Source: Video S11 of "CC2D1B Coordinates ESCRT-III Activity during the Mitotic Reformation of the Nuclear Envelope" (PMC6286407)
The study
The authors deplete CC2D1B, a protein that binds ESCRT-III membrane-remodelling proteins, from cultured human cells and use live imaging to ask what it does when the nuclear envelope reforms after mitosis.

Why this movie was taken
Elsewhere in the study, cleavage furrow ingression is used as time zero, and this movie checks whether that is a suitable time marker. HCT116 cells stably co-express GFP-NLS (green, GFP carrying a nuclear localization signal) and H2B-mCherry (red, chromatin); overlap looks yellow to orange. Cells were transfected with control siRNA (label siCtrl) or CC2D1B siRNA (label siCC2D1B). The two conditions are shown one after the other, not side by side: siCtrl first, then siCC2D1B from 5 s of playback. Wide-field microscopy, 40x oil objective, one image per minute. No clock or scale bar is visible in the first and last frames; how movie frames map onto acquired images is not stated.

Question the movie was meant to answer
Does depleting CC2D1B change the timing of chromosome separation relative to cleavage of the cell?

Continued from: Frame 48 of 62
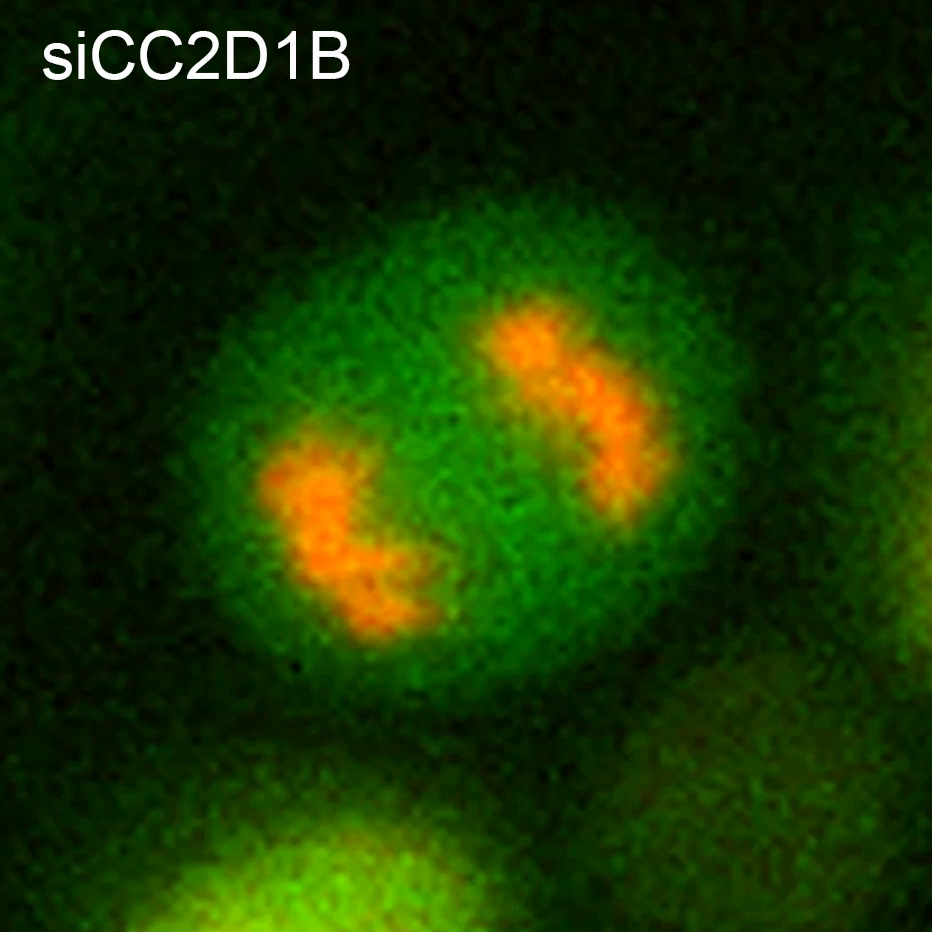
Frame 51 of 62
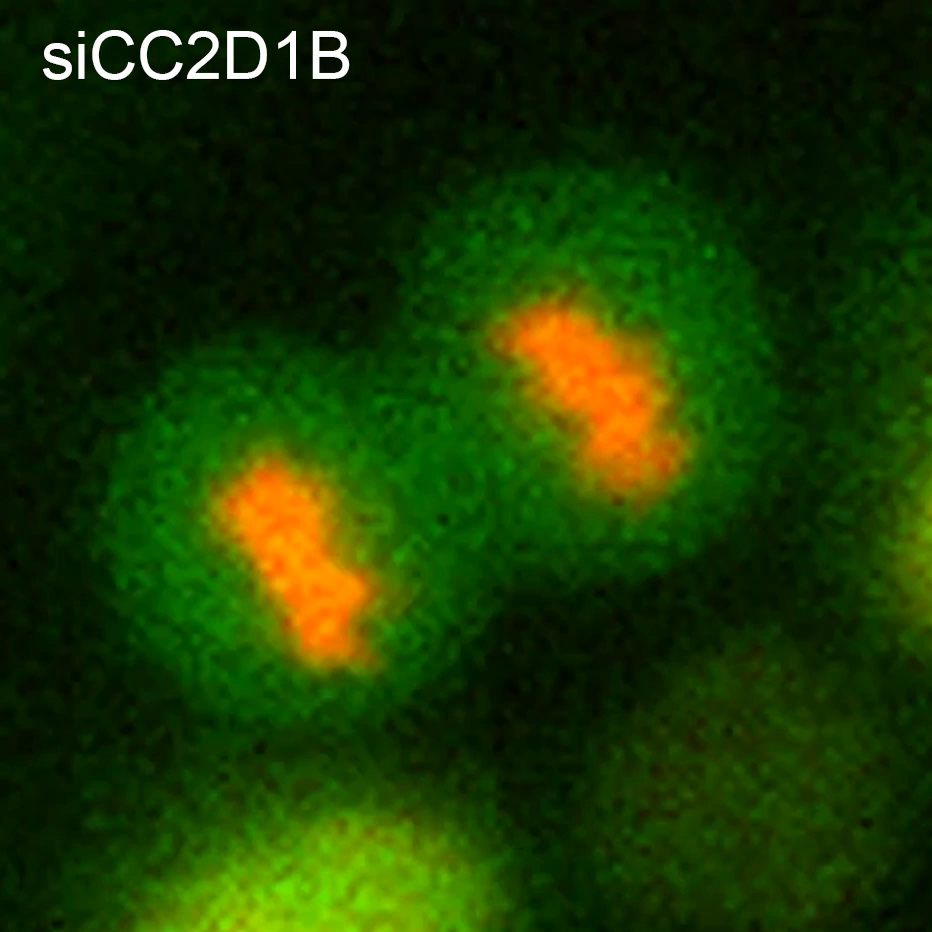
The CC2D1B-depleted cell has started cleavage and its furrow is already deep, while anaphase movement is slowing. The cell first flattened at its equator, a shallow dent appeared between the chromatin masses, and within another frame both flanks had pinched in to form a waist. One flank is only modestly deeper, so ingression is more even than the control's in this plane. The equator clearly still contracts after CC2D1B siRNA, presumably through RhoA-driven actomyosin.

The masses separated in shrinking steps as the cell elongated, and already lie about two thirds of a metaphase cell diameter apart, compared with about half at the control's plateau. Stronger spindle elongation or a less tilted spindle could explain this. Each straightened into a compact bar, and the inward lobe was mostly drawn in, so it was probably trailing chromosome arms rather than a persistent bridge.

The masses became distinct two frames before the first dent, the same interval as the control's. With oblique early views and one cell each, this excludes only a large shift.

GFP-NLS thins at the waist but remains cytoplasmic, so neither mass shows detectable import yet, just as in the control at this stage.

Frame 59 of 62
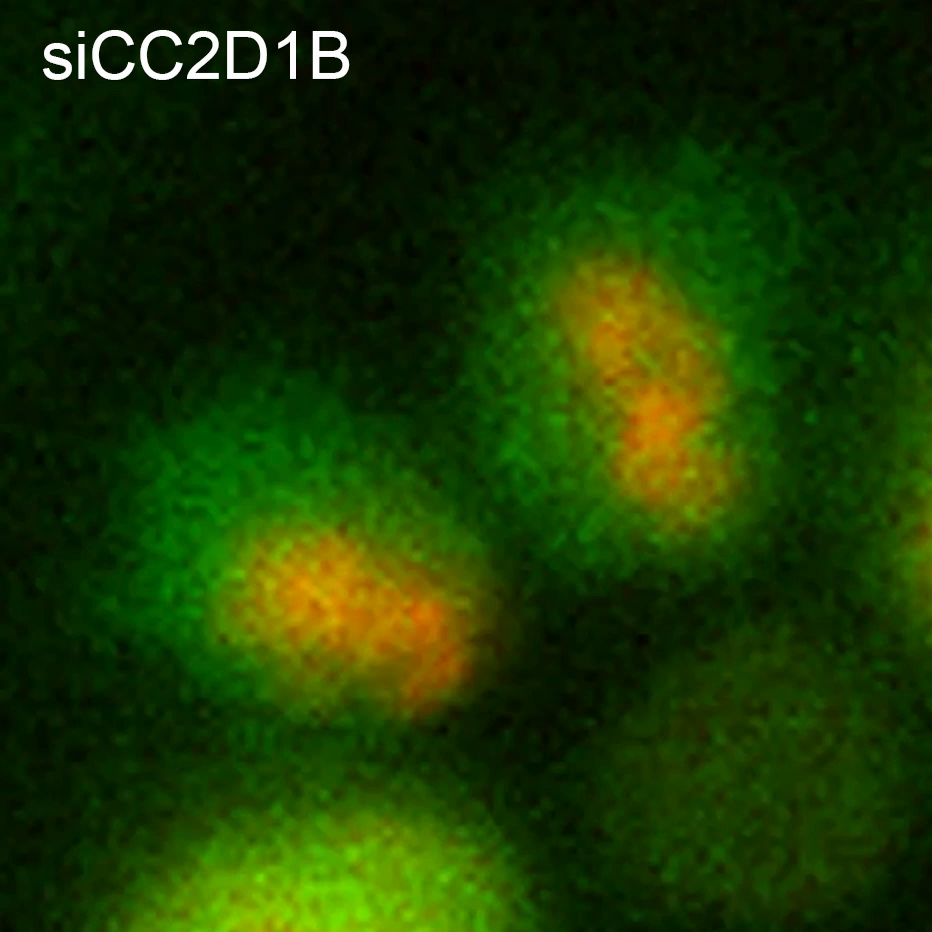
The CC2D1B-depleted cell completes furrow ingression and its daughters move into telophase. The waist closes to a faint seam within about two frames, four after the first dent against about six in the control; a thin bridge could persist unseen, so abscission can't be called. Unlike the control's masses, which stopped early and drew closer, these keep edging apart to nearly three quarters of a metaphase cell diameter, perhaps because the daughters themselves move apart.

The chromatin masses then hinge open, one set of ends spreading while the other stays close. The motion resembles the control's but starts about four frames sooner after furrow onset. It again suggests daughters re-spreading around a residual contact, and one cell per condition can't tie the earlier start to depletion.

H2B-mCherry dims progressively and both masses broaden or lengthen, one more smoothly than the other. A neighbouring nucleus stays bright, so bleaching is unlikely; decompaction probably contributes, although defocus would also soften the masses.

GFP-NLS becomes relatively more prominent over the chromatin, but mostly because mCherry fades, and much remains cytoplasmic. Early import is possible, but sealing can't be judged from this. Cleavage and telophase show no delay, and the two-frame separation-to-furrow comparison stands.

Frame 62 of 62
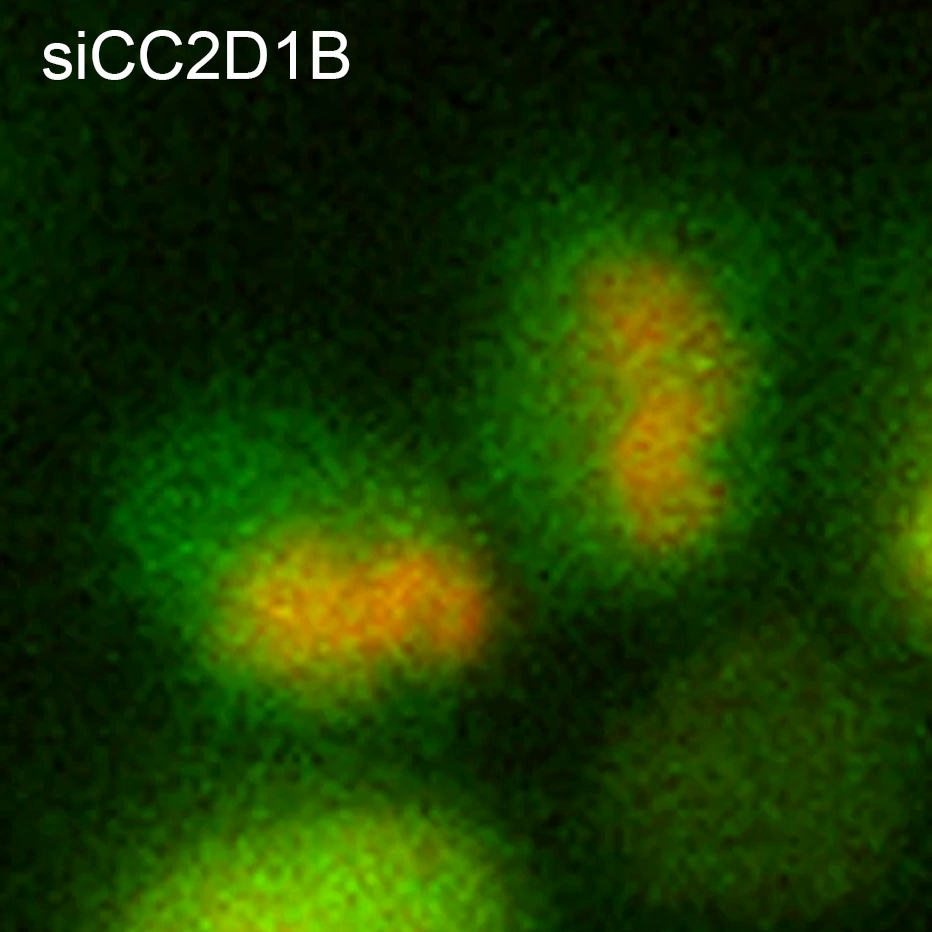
The CC2D1B-depleted daughters continue into early nuclear reassembly and still pivot. Their chromatin masses rotate steadily in opposite directions until they lie nearly at right angles, while the distance between them holds almost constant. This supports the earlier idea of re-spreading around a residual contact or bridge, since renewed segregation would move the masses apart.

GFP-NLS becomes slightly stronger over chromatin, by about 5%, while the cytoplasmic signal poleward of it thins. Early import is a reasonable guess, but fading mCherry, cell thickness and wide-field overlap contribute. Both masses stay notched, less smooth than the control's last frame. However, this clip stops about two frames sooner after furrow onset, and this cell's chromosomes already looked crisper in anaphase, so neither shape nor import can be compared fairly.

In both cells, chromosomes separate visibly two frames before the first dent. That supports furrow ingression as a shared time zero, within the limits of one cell per condition, oblique early views and uncertain frame spacing. It doesn't test envelope sealing.

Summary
A dividing cell must split its chromosomes, cleave between them and rebuild two nuclei. GFP-NLS filling the cytoplasm reports the open envelope, and H2B-mCherry shows the chromosomes.

The control cell (frames 1–31) holds a metaphase plate with neither separation nor furrow at frame 9. Its plate begins to thicken at frame 12, its sister masses are distinct at 14 and the first equatorial dent appears at 16. Chromosome movement is nearly over by 17–18, and the waist closes to a seam at about frame 22. The chromatin then dims and smooths, and the daughters pivot.

The CC2D1B-depleted cell (frames 32–62) gathers scattered chromosomes into a plate by frame 40. The plate begins to thicken at frame 44, two masses are distinct at 47, the first dent appears at 49 and the waist is a faint seam by about 53. Its chromatin masses lie nearly at right angles by 62.

GFP-NLS rises modestly over chromatin, most clearly in one control daughter from about frame 24, so import is probably just starting. If each frame is one acquired image, a frame is one minute.

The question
I see no change in the interval asked about. In both cells the chromosome masses become distinct two frames before the first furrow dent: frames 14 and 16 in the control, 47 and 49 in the depleted cell. Counted from the first thickening of the plate, the intervals are about four and five frames, within the one-frame uncertainty.

Later steps match less closely. Chromosome movement stops in the control while its furrow is still shallow, whereas in the depleted cell the masses keep edging apart after the waist has closed.

The movie answers the question partly. It supports furrow ingression as a shared time zero, but with one cell per condition and early anaphase blurred by an oblique disc-like view in both, it excludes only a large shift. A difference of one frame would go unnoticed. It doesn't show whether envelope sealing is affected.

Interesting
1. Both pairs of daughters swing their chromatin masses in opposite directions after cleavage (frames 28–31 and 56–62). The swing starts about twelve frames after the first dent in the control and seven or eight in the depleted cell. Daughter re-spreading around a residual bridge, or microtubule pulling, could do this. The rotation is clear; its cause, and whether the earlier start means anything, are guesses. Imaging tubulin and the membrane in many cells, then cutting the bridge by laser or inhibiting re-adhesion, would test it.

2. The depleted cell's masses end farther apart: nearly three quarters of a metaphase cell diameter, against a plateau of about half in the control, whose masses then draw closer. Its waist also closes sooner, about four frames after the first dent rather than six. Greater spindle elongation, daughters crawling apart, or simply a less tilted spindle could explain this. The difference in this plane is clear; a link to CC2D1B is only a possibility. Three-dimensional imaging of spindle poles in many cells per condition would test it.

3. The control's furrow starts clearly on one side, while the depleted cell's is only slightly lopsided. Uneven adhesion or cortical contractility may be responsible, and tilt could exaggerate or hide the asymmetry. Three-dimensional imaging of myosin and active RhoA on patterned adhesive surfaces would test it.

